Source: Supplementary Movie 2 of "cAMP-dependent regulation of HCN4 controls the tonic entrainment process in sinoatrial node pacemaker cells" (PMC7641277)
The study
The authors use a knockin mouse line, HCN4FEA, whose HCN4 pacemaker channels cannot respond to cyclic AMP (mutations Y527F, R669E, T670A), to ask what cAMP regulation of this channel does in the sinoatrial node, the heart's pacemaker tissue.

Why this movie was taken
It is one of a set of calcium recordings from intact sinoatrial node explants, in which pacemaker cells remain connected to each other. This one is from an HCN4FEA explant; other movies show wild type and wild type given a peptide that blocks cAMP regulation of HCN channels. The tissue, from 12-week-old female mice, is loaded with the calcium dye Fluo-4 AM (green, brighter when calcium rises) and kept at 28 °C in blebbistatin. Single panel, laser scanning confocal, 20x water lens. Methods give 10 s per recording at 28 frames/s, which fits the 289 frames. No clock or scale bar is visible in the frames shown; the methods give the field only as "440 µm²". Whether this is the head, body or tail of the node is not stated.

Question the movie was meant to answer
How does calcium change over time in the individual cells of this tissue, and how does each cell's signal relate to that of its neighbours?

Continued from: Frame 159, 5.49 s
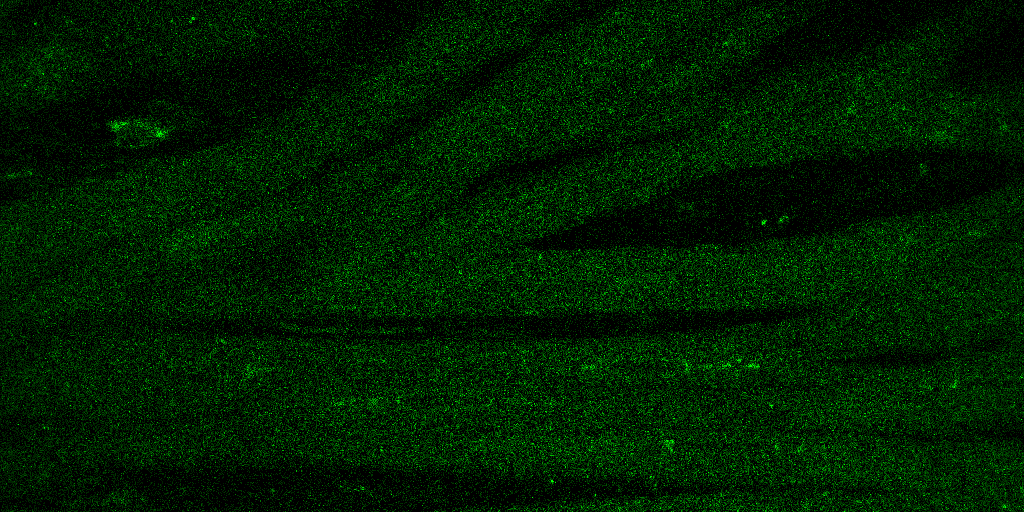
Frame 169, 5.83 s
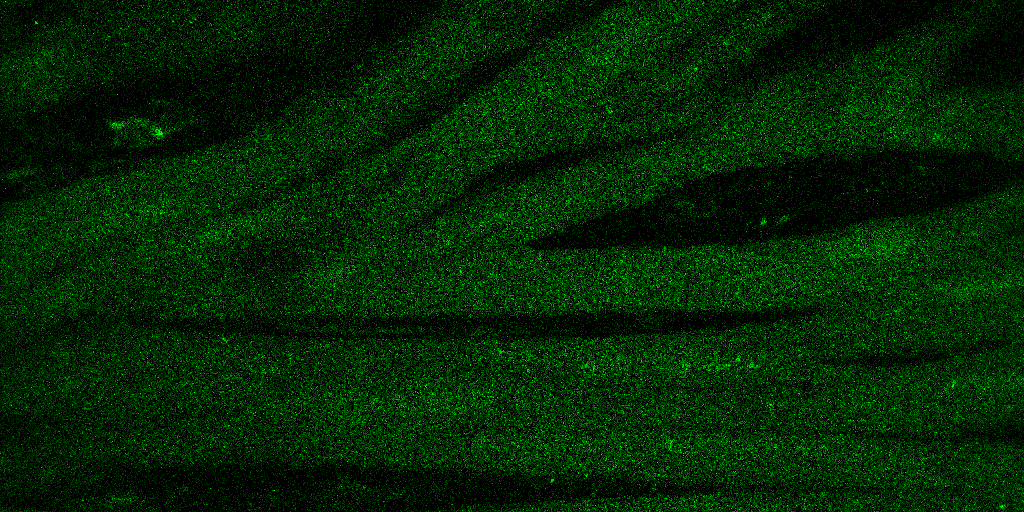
The connected cells take a longer diastole after the early beat, then fire again about 0.5 s after it. Two rounds of local release fall within that pause. The faint patches at 5.49 s have gone by 5.56 s without a beat following, so those releases ended on their own. By 5.66 s a compact, bright release appears in an upper strand beside the junction, with a weaker one spanning a strand above the spindle. By 5.73 s the whole-cell rise has swallowed both. The second round is well placed to add late exchanger current, but that contribution remains a guess.

The junction release lies beside the persistently dim area rather than within it, again as expected if less cell is in focus there.

Calcium is mostly down by 5.83 s, but a patch in the strand below the spindle stays raised, probably from slower removal or late release. Bright points inside the spindle vanish at 5.76 s and then return, so residual contraction probably also moves tissue out of focus.

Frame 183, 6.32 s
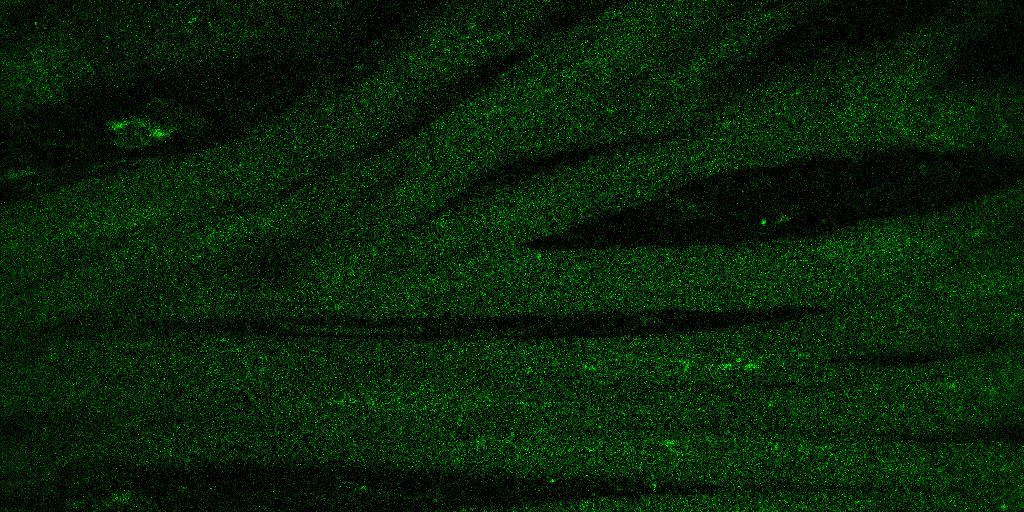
The connected cells fire another shared beat about 0.4 s after the last, with local releases again scattered through separate cells beforehand. Calcium is near diastolic by 6.01 s, when a compact patch appears in an upper strand and a smaller one in the strand below the spindle. The first is broader at 6.08 s; the second has gone, so it ended without spreading through its cell. At 6.15 s the lower strands are rising strongly while two other patches stand out in still-resting upper cells. Different sites thus reach release at different times, although the beat is shared.

Several elongated, sharply outlined areas in the rising strands stay dim, then fill by 6.25 s. Their shape favours nuclei, where calcium probably arrives late by diffusion, over unrecovered ryanodine receptors.

The strand below the spindle stays raised at 6.25 s near where it did at 5.83 s, and faintly at 6.32 s. That repetition favours locally slower removal over a chance late release, though residual contraction or more cell in focus could contribute.

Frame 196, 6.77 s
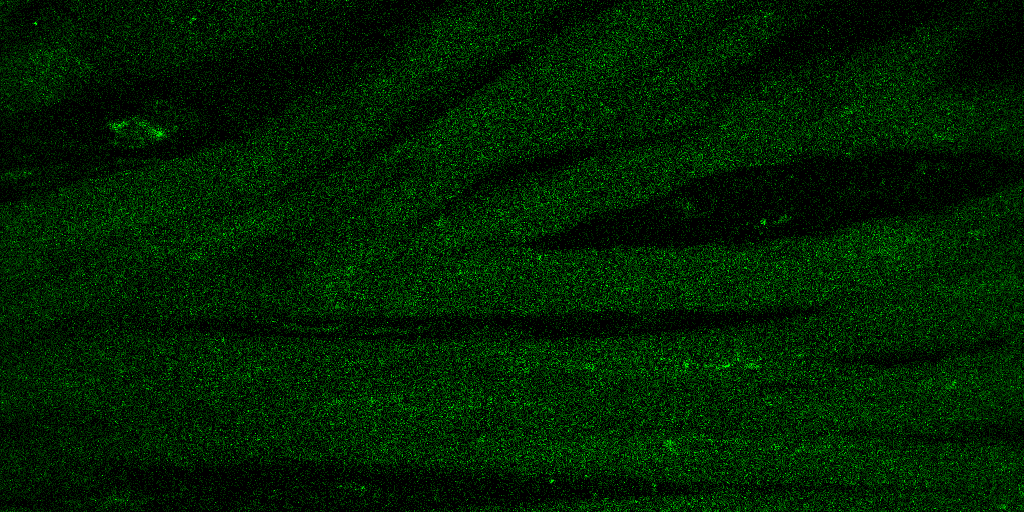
The connected cells fire another shared beat about 0.4 s after the last, but this time the clearest local release beforehand is in a lower strand. Calcium settles to diastolic by 6.46 s, when a small patch appears there. By 6.53 s it has parted into two fronts, which lie farther apart along the strand at 6.56 s: a small wave spreading both ways, probably as ryanodine receptors recruit neighbours on each side. A fainter patch appears beyond the spindle, and two compact ones near the strand junction at 6.56 s. Most of the upper strands, often active before earlier beats, show at most weak patches, yet they join fully by 6.63 s. A cell therefore need not show visible release of its own to take part, as expected if membrane excitation carries the beat.

The dim area at the junction stays dim at 6.63 s, as in diastole, again favouring less cell in focus.

Calcium is mostly down by 6.70 s. The strand below the spindle again stays raised, faintly even at 6.77 s, a third recurrence that supports a local property of that cell or its focus rather than chance release.

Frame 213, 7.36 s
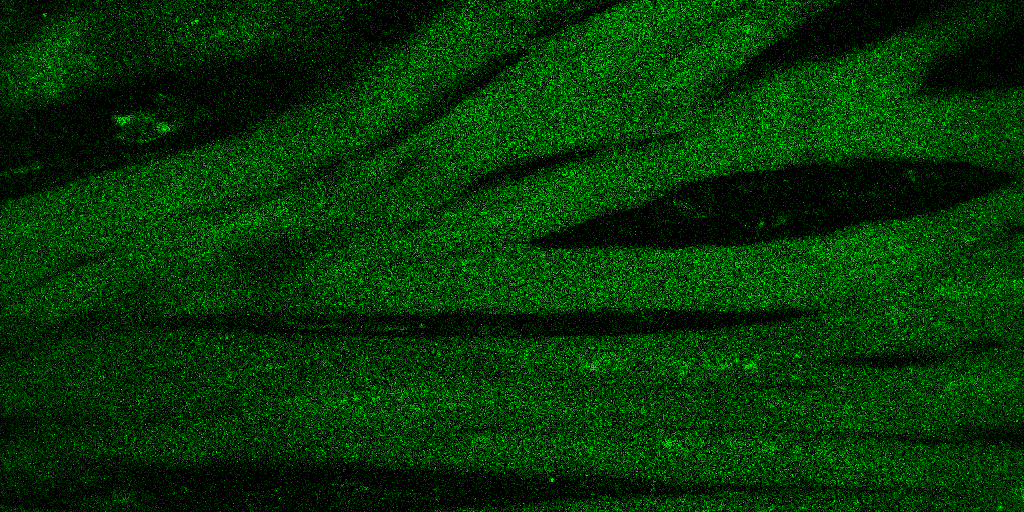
The connected cells fire two shared beats, the second early: calcium is high in most strands at 6.98 s, near diastolic by 7.15 s, then high again at 7.29 s, an interval of about 0.3 s. The second rise looks about as strong as the first, so stores were probably largely refilled. Little local release shows before either beat; one compact patch in the strand below the spindle at 7.19 s is gone by 7.26 s. This weakens the case that visible releases set when early beats come, though smaller or out-of-view ones remain possible.

That patch lies near the area that again stays raised at 7.08 s, so this cell may release readily as well as clear calcium slowly.

The sharply outlined dim areas in the lower strands reappear at the same places at 6.98 and 7.29 s, and fill by 7.01 s after the first. Fixed sites after different diastoles further favour nuclei. At 7.36 s calcium is falling, and the spindle has shortened again with residual contraction.

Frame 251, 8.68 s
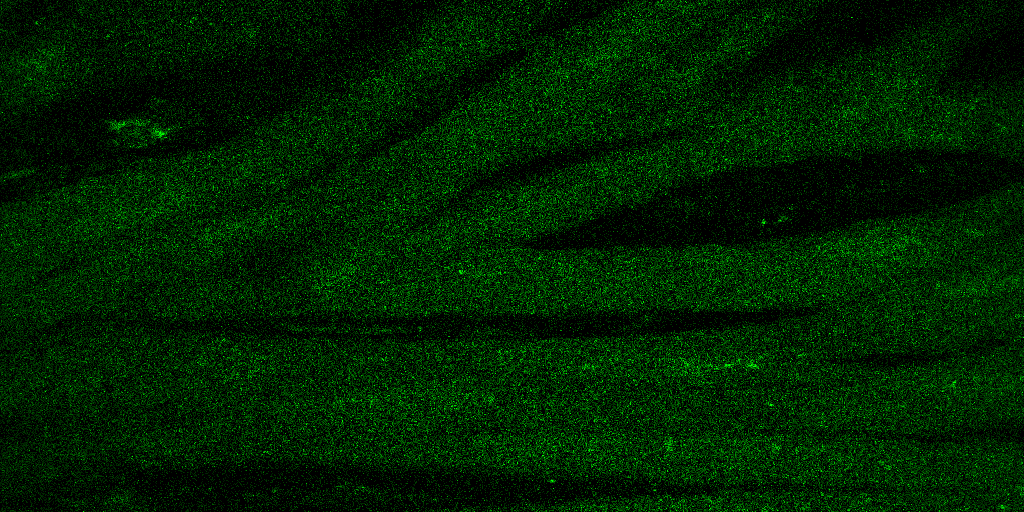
The connected cells fire four more shared beats, at about 7.64, 7.92, 8.26 and 8.54 s. With those at 6.98 and 7.29 s they form a sustained faster rhythm, 0.28 to 0.35 s apart, in place of the earlier 0.4 s or more. The cells speed up together although their HCN4 cannot respond to cAMP; what drives the change is not visible.

Local release is sparse between these beats. Compact patches show in a few cells, one near the spindle's tip at 8.16 s, one near the junction at 8.19 s, and one diffuse release in an upper cell at 8.23 s as the lower strands rise; none becomes a broad wave. In the slower rhythm, releases mostly returned about 0.28 s or more after a beat. The next beat now comes at about that time, so probably the diastole ends before most stores and ryanodine receptors can release, rather than release being lost. Visible release therefore does not explain the faster pace; membrane current or excitation arriving from elsewhere is more likely.

Transients remain nearly as strong as before, so stores probably refill well even in these short diastoles. By 8.68 s calcium is mostly down, but the strand below the spindle again stays slightly raised, probably that cell's fixed property or its focus.

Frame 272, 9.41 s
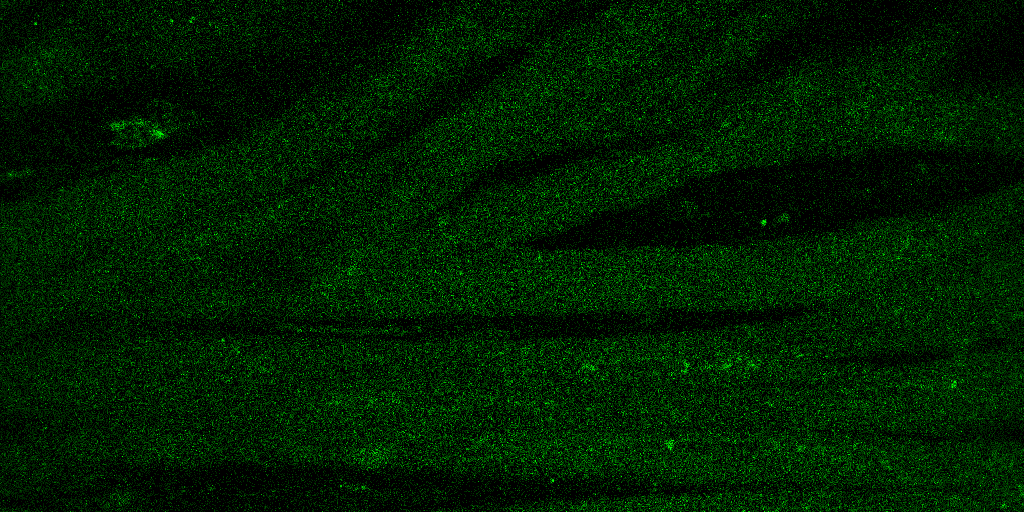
The connected cells fire two more strong shared beats, at about 8.85 and 9.17 s, continuing the fast run at intervals near 0.3 s. Calcium is falling again by 8.96 s, rises in nearly all strands at 9.17 s and is mostly down by 9.31 s. The strong transients again suggest stores that refill well at this pace.

Only a faint spot above the spindle, at 9.06 and 9.13 s, hints at local release before the second beat, so visible release again does not explain the beat's timing.

At 9.17 s a broad area of one lower strand stays dim while tissue farther along it is bright, and the gap closes only as the brighter tissue returns to diastolic. The same area has looked this way in every beat since the first, after long and short diastoles alike. These cells therefore make a smaller transient, rather than lagging because of the fast rhythm; perhaps they release less, or less of the cell lies in focus.

The strand below the spindle again clears slowly. By 9.41 s faint patches near the junction and in a lower strand may mark returning release; no new beat has begun.

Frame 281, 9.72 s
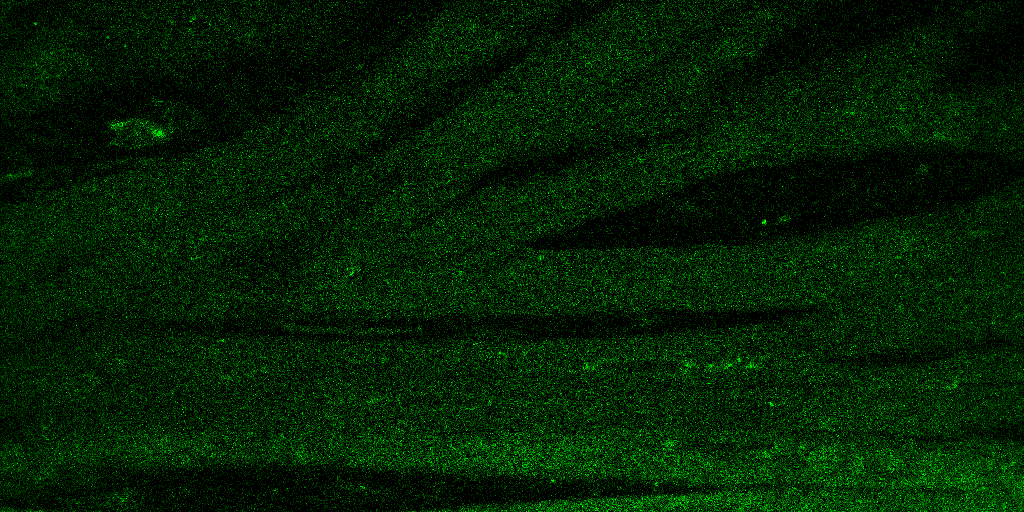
The connected cells fire another strong shared beat and begin the next only about 0.3 s later. Fluo-4 jumps from near-diastolic at 9.41 s to high in nearly all strands at 9.44 s, is near diastolic again by about 9.62 s, and rises in the lowest strands at 9.72 s. The faster run is thus still holding, with no return to the earlier pace. Broad local release remains scarce beforehand, beyond faint patches at 9.41 s, so membrane currents or excitation from outside this field probably matter.

The broad area of a lower strand that makes a smaller transient is again dim at 9.44 s and stays dimmer than tissue farther along at 9.48 s. Since it behaves this way whether the preceding diastole is long or short, it reflects a local property or focus rather than slow recovery of ryanodine receptors at this rate. The lowest-strand onset at 9.72 s may again reflect scan order. The strand below the spindle still clears slowly.

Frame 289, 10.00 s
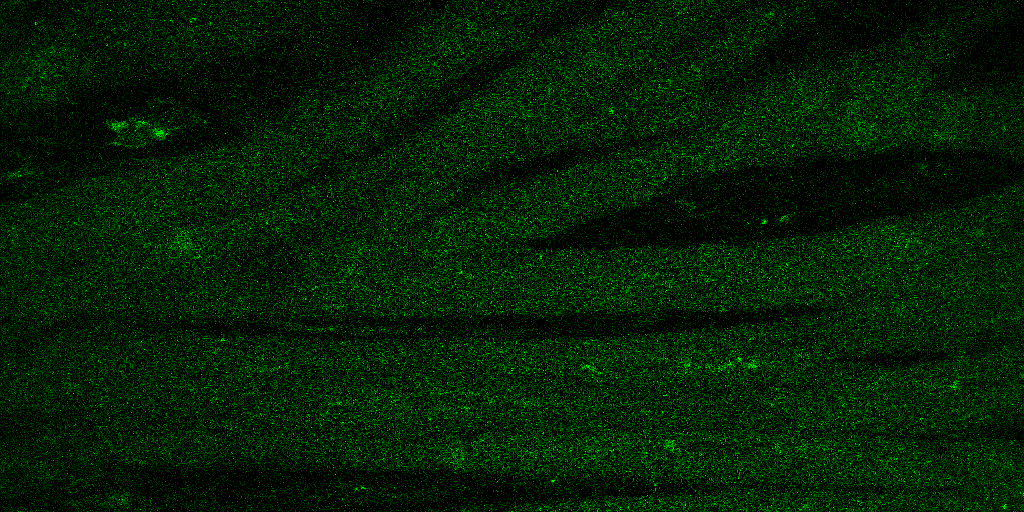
The connected cells complete the beat that began in the lowest strands, then rest, and local release returns, most clearly in one upper-strand cell. Fluo-4 is high in nearly all strands at 9.76 s, mostly down by 9.86 s and near diastolic by 9.97 s. At 10.00 s a compact patch stands out in an upper strand where none was visible just before, probably ryanodine receptors opening from a refilling store about 0.25 s after the beat began. It lies at a site that also released at 0.00, 0.56, 0.97, 3.99 and 5.45 s, so that cell can still release locally at the end of the fast run. Its neighbours do not follow, and no new beat has started.

The broad area of one lower strand again makes a smaller transient at 9.76 s, as in every beat. The junction area also remains dim at 9.83 s, as expected if less cell lies in focus.

The strand below the spindle again clears slowly. Across the beats seen, these cells share transients while keeping separate diastolic releases, so losing HCN4's cAMP response has not visibly uncoupled or silenced them here.

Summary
Connected sinoatrial node cells normally reach threshold through slow diastolic depolarization, carried partly by HCN4 current and partly by sodium-calcium exchange after local calcium release. An action potential then opens L-type channels, ryanodine receptors amplify the calcium rise, and SERCA and the exchanger remove it. Here HCN4 cannot respond to cAMP, yet nearly all strands fire 26 shared transients, each mostly cleared within about 0.1 to 0.15 s. Until about 7.0 s, intervals are mostly 0.39 to 0.47 s (near 140 per minute), except for early beats near 1.4 and 5.2 s (about 0.33 s), each followed by a somewhat longer pause. From 7.0 s they stay near 0.3 s (about 195 per minute) to the end. Between beats, individual cells release calcium locally, mostly from about 0.28 s after a beat. Several releases become waves that spread both ways along a strand, parting into two fronts at 0.59, 1.88, 4.48 and 6.53 s. Whole-cell transients do not visibly weaken over the movie.

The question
The movie answers partly. Each strand alternates between low diastolic calcium and a brief whole-cell transient, and neighbours share these beats one for one: 0.17, 3.23, 4.51 and 9.44 s show nearly all strands bright together. Diastolic releases and waves are individual: at 4.44 and 10.00 s one patch brightens while adjacent strands do not follow. Cells carrying waves still join the next beat, so they are not silent. I saw no clearly identifiable silent pacemaker cell, but indistinct cell borders, dim areas and a single focal plane could hide some; other work from this group reports non-firing cells in intact nodes (PMC8191466). Scan timing prevents conduction order from being read across strands. The wild-type recording beats steadily about every 0.26 s, with almost no local release, and the peptide-treated one shows conspicuous waves. But the wild-type diastole ends before releases usually return here, so one recording of each cannot separate rate from genotype.

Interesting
1. The tissue shifts to a faster rate near 7.0 s and holds it. A different leading site could have taken over, or pacemaker drive could have changed independently of HCN4's cAMP response. Visible releases become sparse then, but at equal delays after a beat they are no rarer, so the shorter diastole probably cuts them off. The shift is clear; its cause is unknown, and one recording cannot show that it is typical, though these mice are reported to have sinus dysrhythmia (PMC8191466). Longer wide-field optical mapping with electrical recording, with and without β-adrenergic and muscarinic blockers, would test this.

2. Bidirectional waves leave a mark on the next beat: areas swept at 0.59, 1.88 and 4.48 s then brighten about 12 to 27% less, relative to nearby upper strands, than in other beats. Stores or ryanodine receptors there have probably not recovered. One upper-strand site also releases repeatedly, at 0.00, 0.56, 0.97, 3.99, 5.45 and 10.00 s. I am fairly sure of both patterns, but not that release helps start beats. Faster imaging with membrane voltage, plus ryanodine or exchanger inhibition, could test that.

3. Small areas of the strand below the spindle clear calcium about half as fast as nearby tissue, while part of a lower strand makes a smaller transient in every beat, whatever the preceding interval. Cells may differ in SERCA uptake or release. Recurrence is clear; motion and focus weaken the interpretation. Ratiometric imaging under stronger motion block, then SERCA and ryanodine-receptor staining of the same cells, would help.

